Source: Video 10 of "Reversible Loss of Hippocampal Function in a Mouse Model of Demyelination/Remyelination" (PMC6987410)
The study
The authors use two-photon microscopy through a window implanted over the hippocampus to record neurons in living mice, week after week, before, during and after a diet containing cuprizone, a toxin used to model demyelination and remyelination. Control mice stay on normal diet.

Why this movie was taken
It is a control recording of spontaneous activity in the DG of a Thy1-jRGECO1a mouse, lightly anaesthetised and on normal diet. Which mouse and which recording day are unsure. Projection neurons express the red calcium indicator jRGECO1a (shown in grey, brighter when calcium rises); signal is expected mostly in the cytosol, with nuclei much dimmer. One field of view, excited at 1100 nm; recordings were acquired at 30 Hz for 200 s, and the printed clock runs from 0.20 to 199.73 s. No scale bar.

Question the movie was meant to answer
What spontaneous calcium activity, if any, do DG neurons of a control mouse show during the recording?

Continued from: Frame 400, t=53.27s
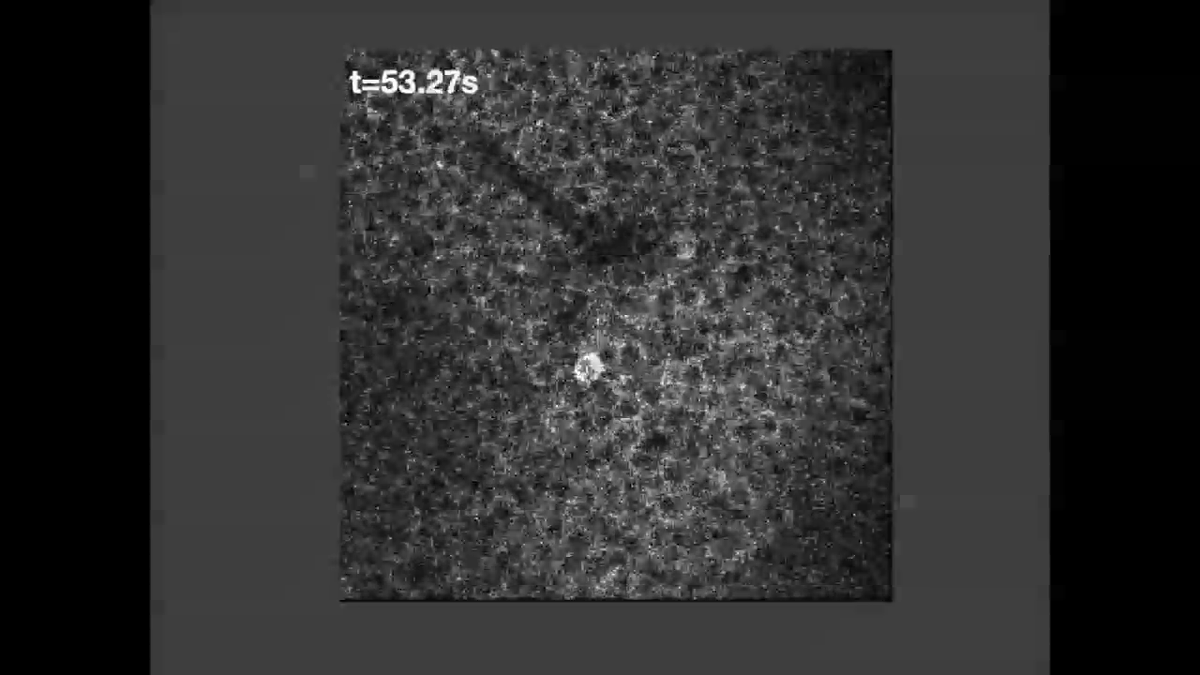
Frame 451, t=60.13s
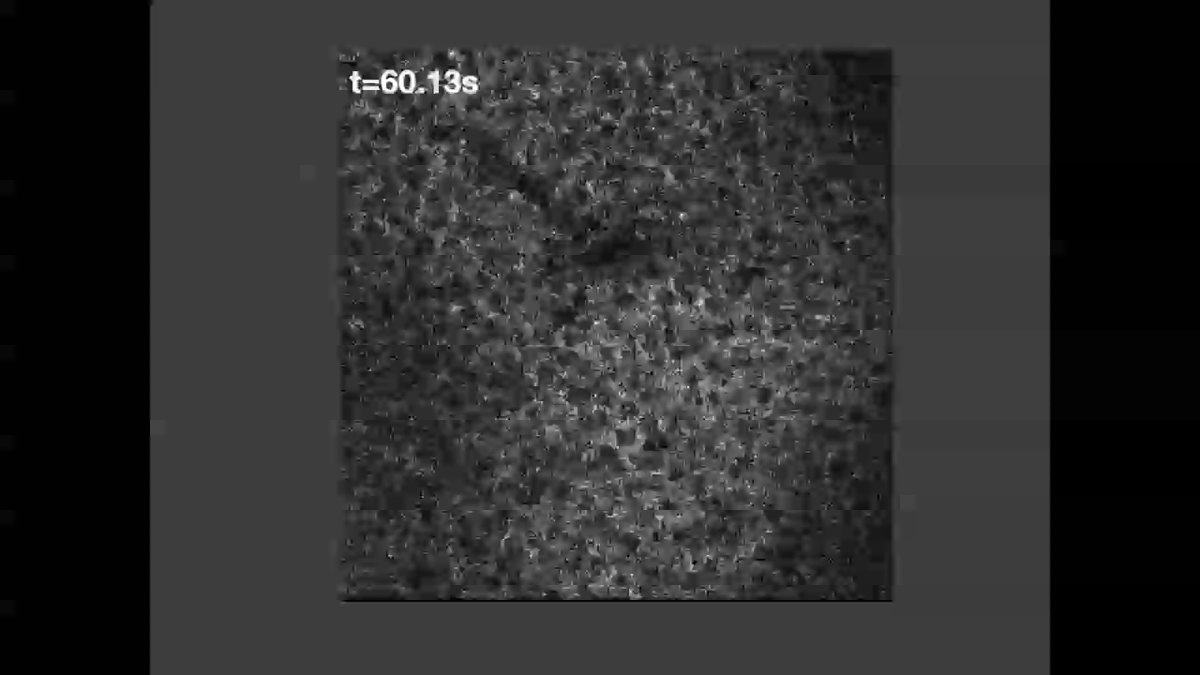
The strongly active granule cell below the vessel probably fires a second burst before it recovers, while several other cells have shorter rises. Its calcium falls to about half by 53.7 s, climbs again to a second peak at 54.5 s, where the rim surrounds a clearly dark nucleus, and no longer stands out by 55.7 s. A rise after a fall is better explained by renewed spikes than by slow clearance. The weaker cell beside the vessel has already merged with its neighbours at 54.5 s, fitting fewer spikes.

Another soma, near the narrow end of the vessel, shows a full ring at 54.1 s and has faded by 55 s. At 56.1 s a compact site above the narrow end of the vessel and a weaker ringed soma about two cells below it brighten together; the ring is gone within a second, while the compact site is still faint at 57.7 s. It is smaller than a soma and may be a cell cap or dendrite. At 58.5 s a compact site low in the dim tissue lights up and clears within about a second. By 60.1 s the layer is again near rest.

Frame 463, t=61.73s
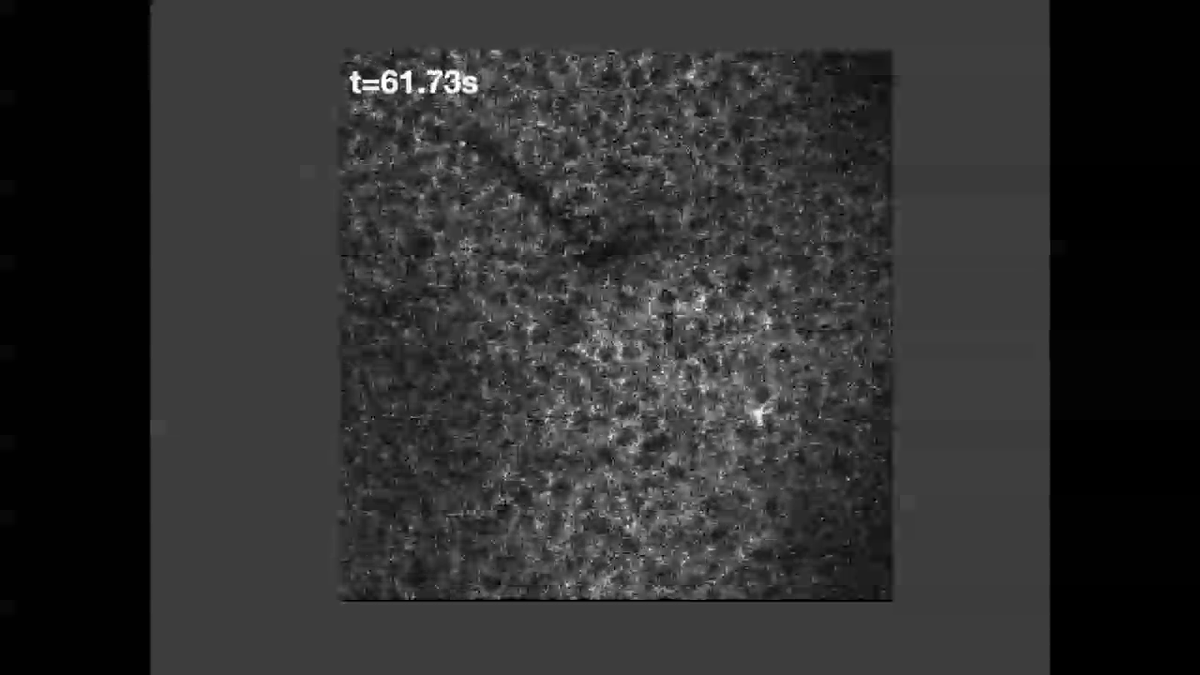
The granule cell layer stays near rest for about another second, then one neuron at the edge of its brightest part, some way below the vessel, has an abrupt calcium rise. Its site can't be told from its surroundings at 61.3 s, but by 61.7 s it is the brightest structure in the field. A rise within 0.4 s fits a burst of spikes. The vessel outline shifts mainly earlier in the interval and changes less over this last step, so a depth change is unlikely to be the whole cause.

The active site is a small forked wedge rather than a ring. This may be cytosol squeezed between neighbouring cell bodies, or the top of a soma where a dendrite begins; a branching dendrite passing through the layer is also possible. Nearby cells don't brighten clearly with it, so this again looks like one cell firing amid a mostly silent population. Whether it fades in place will test this.

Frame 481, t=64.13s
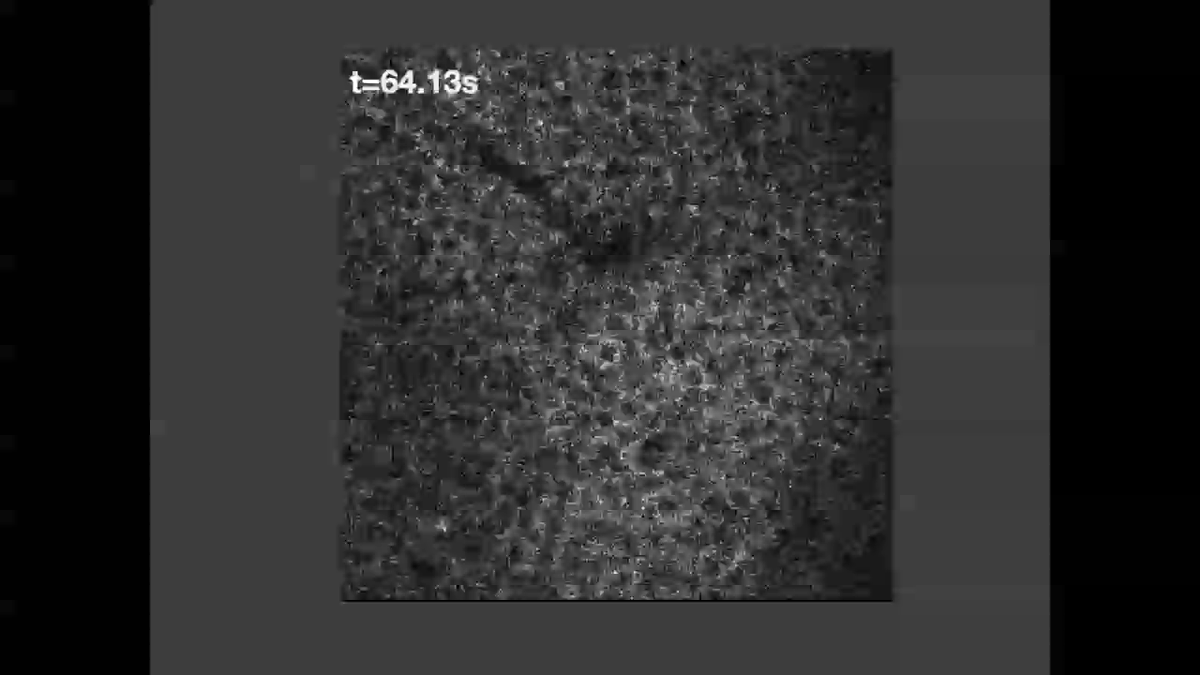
The neuron that fired at 61.7 s clears its calcium within about a second, and the granule cell layer returns to near rest. Its forked site is weaker but still in place at 62.1 s and indistinct by 62.5 s, while the vessel outline barely changes. That supports a real transient over a depth shift. The fall is quicker than in the ringed neuron at 53–54.5 s, probably because fewer spikes were fired, or because a thin process clears calcium faster than a soma. Whether it is soma or dendrite stays unresolved.

A small cluster of cytosolic rims below the vessel looks slightly brighter at 62.1 s and not afterwards; this is too weak to call firing. From 62.5 to 63.3 s few sites rise even weakly, as expected for cells held below threshold by inhibition. In the dim lower corner a small site then brightens in steps, faint at 63.7 s and clear at 64.1 s. This gradual build-up at one place fits a modest calcium rise better than a sudden shift of the tissue.

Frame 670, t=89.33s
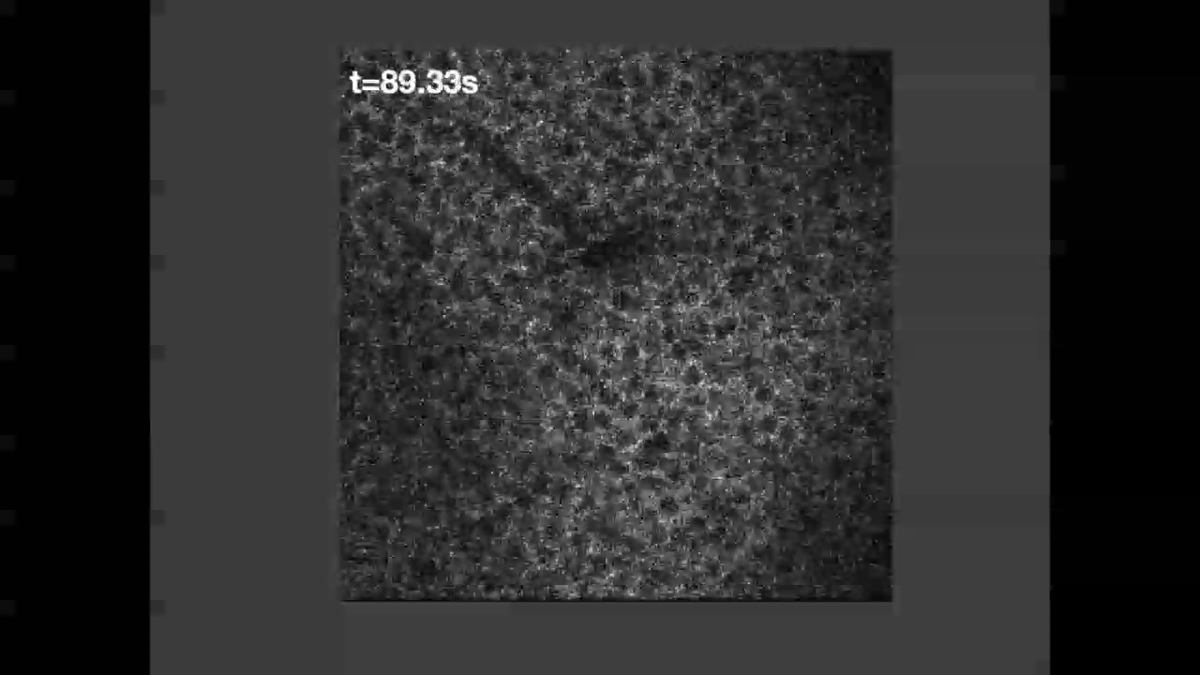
The granule cell population is much quieter over this 25-second interval, but a few cells still have modest, isolated calcium rises. The small site in the dim lower corner at 64.1 s has faded within half a second. A soma-edge patch toward the right of the field brightens at 70.5 s and fades within about a second, a small site left of the brightest region follows at 71.7 s, a cell left of the vessel at 78.1 s, and another nearby at 79.7 s. A cell beside the wide end of the vessel, probably the one that rose weakly at 53.3 s, brightens slightly at 82.1 s. Each is weaker than the ringed somata seen earlier, which fits one or a few spikes rather than long bursts.

No cell holds a lasting calcium rise and nothing spreads across the layer: cytosolic rims stay low around dark nuclei, as expected if inhibition holds most cells below threshold and calcium extrusion keeps pace with leak. One gap in the bright region stays darker than its neighbours throughout, probably a capillary cut across or a cell without indicator rather than a silent neuron.

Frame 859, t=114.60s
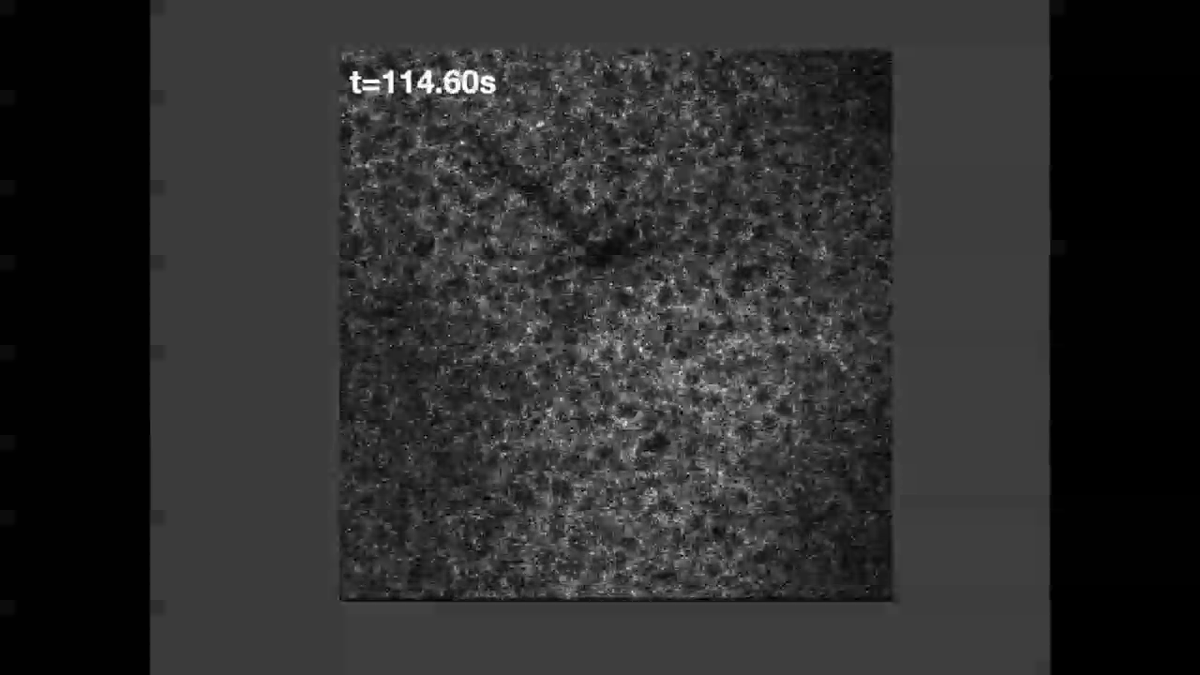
Isolated calcium rises continue at a low rate rather than as a shift of the whole granule cell layer. At 90.9–91.3 s a compact bright site, probably one side of a soma, lights up above the wide end of the vessel and is nearly gone by 92.1 s. At 93.3 s a short oblique site low in the brightest region far outshines its neighbours; it stays high for about two seconds and has faded by about 96 s. That plateau suggests sustained firing or slow clearance. It shows no dark nucleus, so it could be a cell cap or a dendrite.

The oblique process along the side of the vessel that rose at 14.1 s brightens again, with the same shape, at 100.1 s, so it is a repeat at one structure. A weak soma-sized rise low in the layer peaks at 108.5 s. At 110.2 s the rims below the vessel look stretched but are no brighter than before, so tissue movement rather than shared firing explains them.

The pinpoint above the narrow end of the vessel does not change at 114.6 s; it is a constant bright spot, perhaps indicator trapped in lysosomes, as reported in these mouse lines (PMC6181368). Most cells stay near baseline, consistent with strong inhibition keeping firing sparse.

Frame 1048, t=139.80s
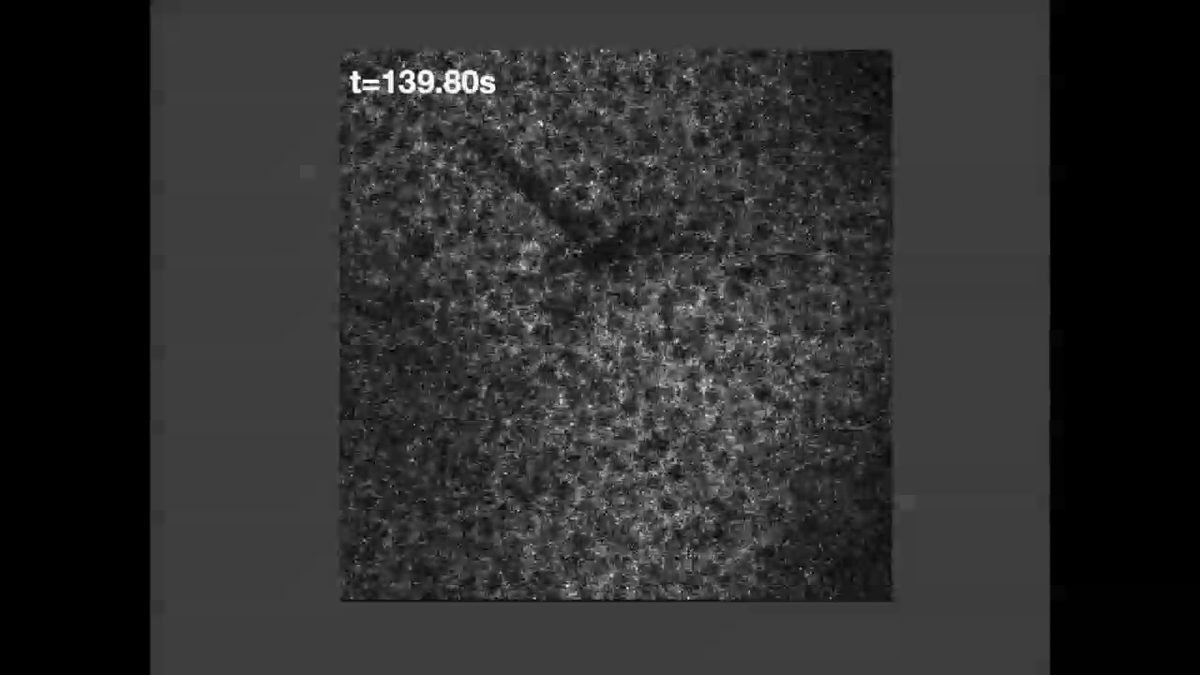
A single granule cell beyond the wide end of the vessel fires twice in this interval, the clearest repeat in a later part of the recording. Its cytosolic rim forms a thin, complete ring around a dark nucleus at 127.4 s, fades within about a second, and rings again in the same place at 138.6 s, this time with a short process at one side. A second, weaker ring several cells away brightens with it at 127.4 s only, so the two are not firmly coupled.

Smaller sites also rise briefly: one low in the layer at 119.7 s, and a faint ringed cell near the upper corner at 127.0 s. The oblique process beside the vessel peaks once more at 136.1 s. At 139.8 s a rounded, soma-sized patch beside the wide end of the vessel, on the side opposite the repeating ring, rises modestly above its neighbours. The dark gap in the brightest region and the vessel's width do not change then, so a small calcium rise is likelier than a shift in depth. The pinpoint above the narrow end of the vessel stays constant and does not count as firing. Most cells stay near baseline.

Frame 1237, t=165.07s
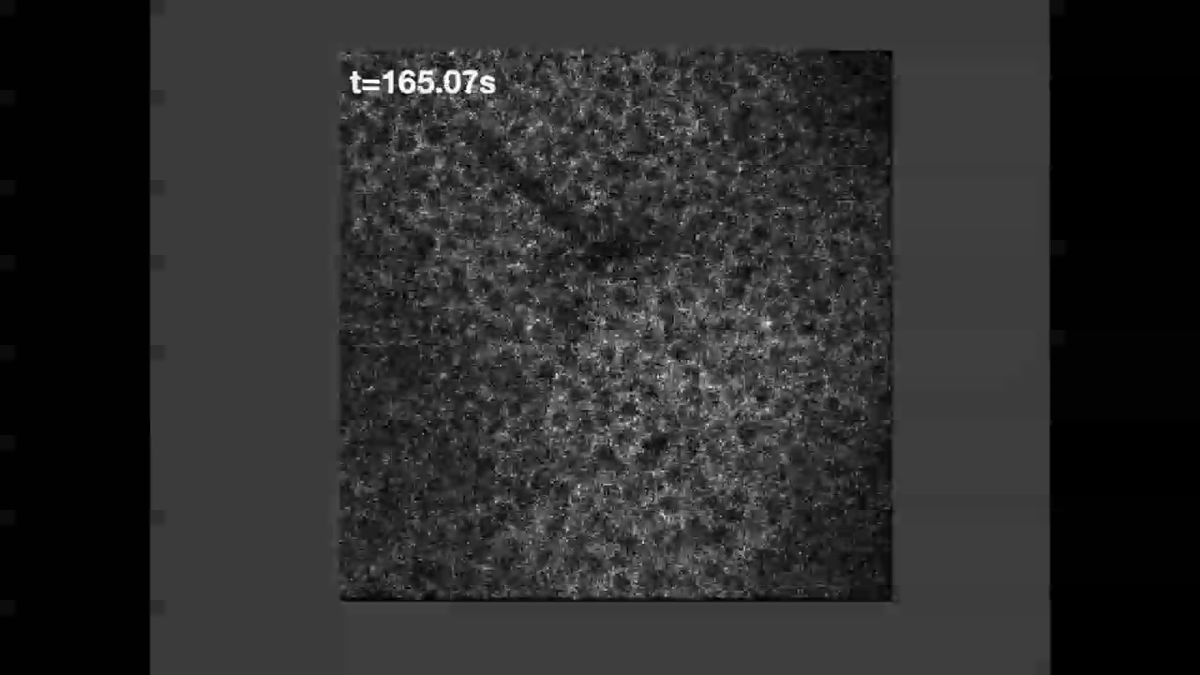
Three granule cells fire strongly one after another within about four seconds, then the layer falls quiet for nearly eighteen. A soma at the left of the brightest region starts at 141.8 s, peaks at 142.6 s and has faded by about 145 s. A filled, soma-sized patch two to three cells away starts at 143.8 s and peaks at 144.6 s, the strongest calcium rise of the interval, then clears by about 147 s. The soma beside the wide end of the vessel that rose weakly at 139.8 s then shows a bright ring at 145.8 s, gone within a second.

The first two are close neighbours, but the third is about ten cells off and the cells between stay dim, so this is not a wave. Shared entorhinal input or chance could explain the cluster. The filled patch lies about one cell from the site active at 93.3 s and is probably a different cell.

The soma beside the vessel shows a very faint rim at 156.6 s, too weak to count as firing. At 164.1 s a tiny site in the right part of the layer brightens and decays over about a second, leaving a spot at 165.1 s; it may be a dendrite or cell cap.

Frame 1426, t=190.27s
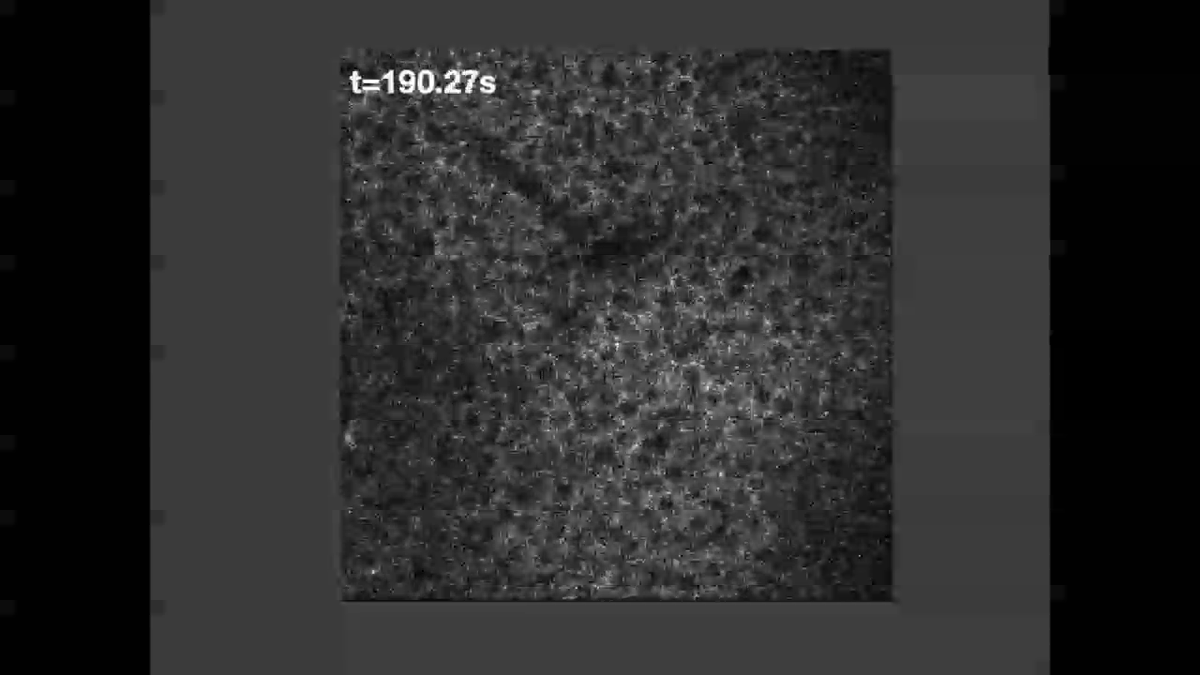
The granule cell population stays mostly at rest for another 25 seconds, with only small, brief calcium rises and no soma forming a clear bright ring or filled patch. The tiny spot left from 164.1 s has gone. A small site low in the layer rises at 166.9 s, others near the lower edge at 175.4 and 177.0 s, and one in the dim tissue left of the brightest region at 186.2 s. The one at 177.0 s fades over about a second, leaving the speck seen at 177.5 s, which fits a small transient better than noise.

Two sites at the left edge of the field brighten within a second of each other, at 189.4 and 190.3 s. The same two places rose together, weakly, at 18.9 s. They could be linked cells or processes, but at the margin of the field a sideways shift could also bring them in.

Rims in the brightest region and the dark gap there keep the same level at 173.5 s, so neither shared firing nor depth drift is needed. Cells that fired earlier show no lasting calcium load, consistent with effective clearance.

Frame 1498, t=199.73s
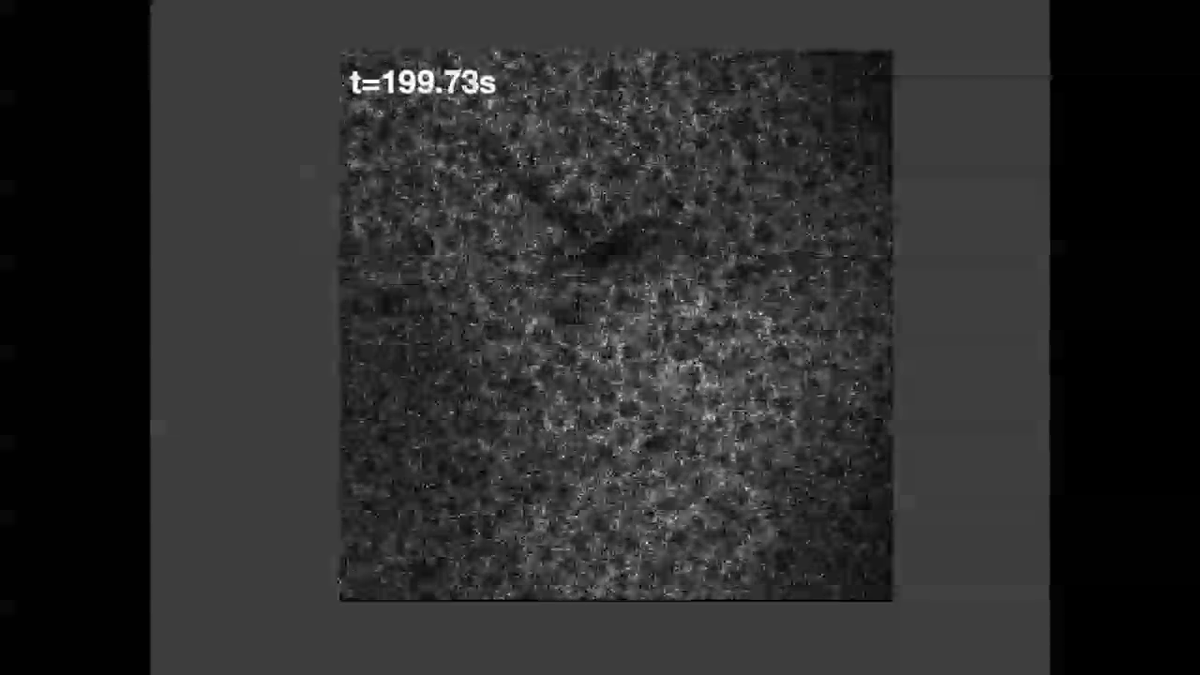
The granule cell layer ends the recording as it began, mostly near rest, with only small rises in the last nine seconds. The oblique process beside the vessel brightens at 190.7 s, its fourth clear rise with the same shape, after 14.1, 100.1 and 136.1 s, and the site at the left edge is lost by 191.9 s. A small site near the lower edge peaks at 192.6 s. At 196.3–196.7 s a modest rise appears at the soma below the vessel that fired at 36.9 s and 46–48 s, and is gone by 198.3 s. This is probably weak renewed firing, although a margin opened along the lower edge at the same moment.

Over 200 s these neurons showed brief, isolated calcium rises, repeated in a few cells, without a wave or lasting calcium load. Strong inhibition probably keeps firing this sparse, and anaesthesia may reduce it further. Strong rises became less frequent: about 38 came in the first 65 s and about 21 in the remaining 135 s, after allowing for a slow loss of overall brightness. Deepening anaesthesia, chance or a change in input could cause this, and the movie does not show which.

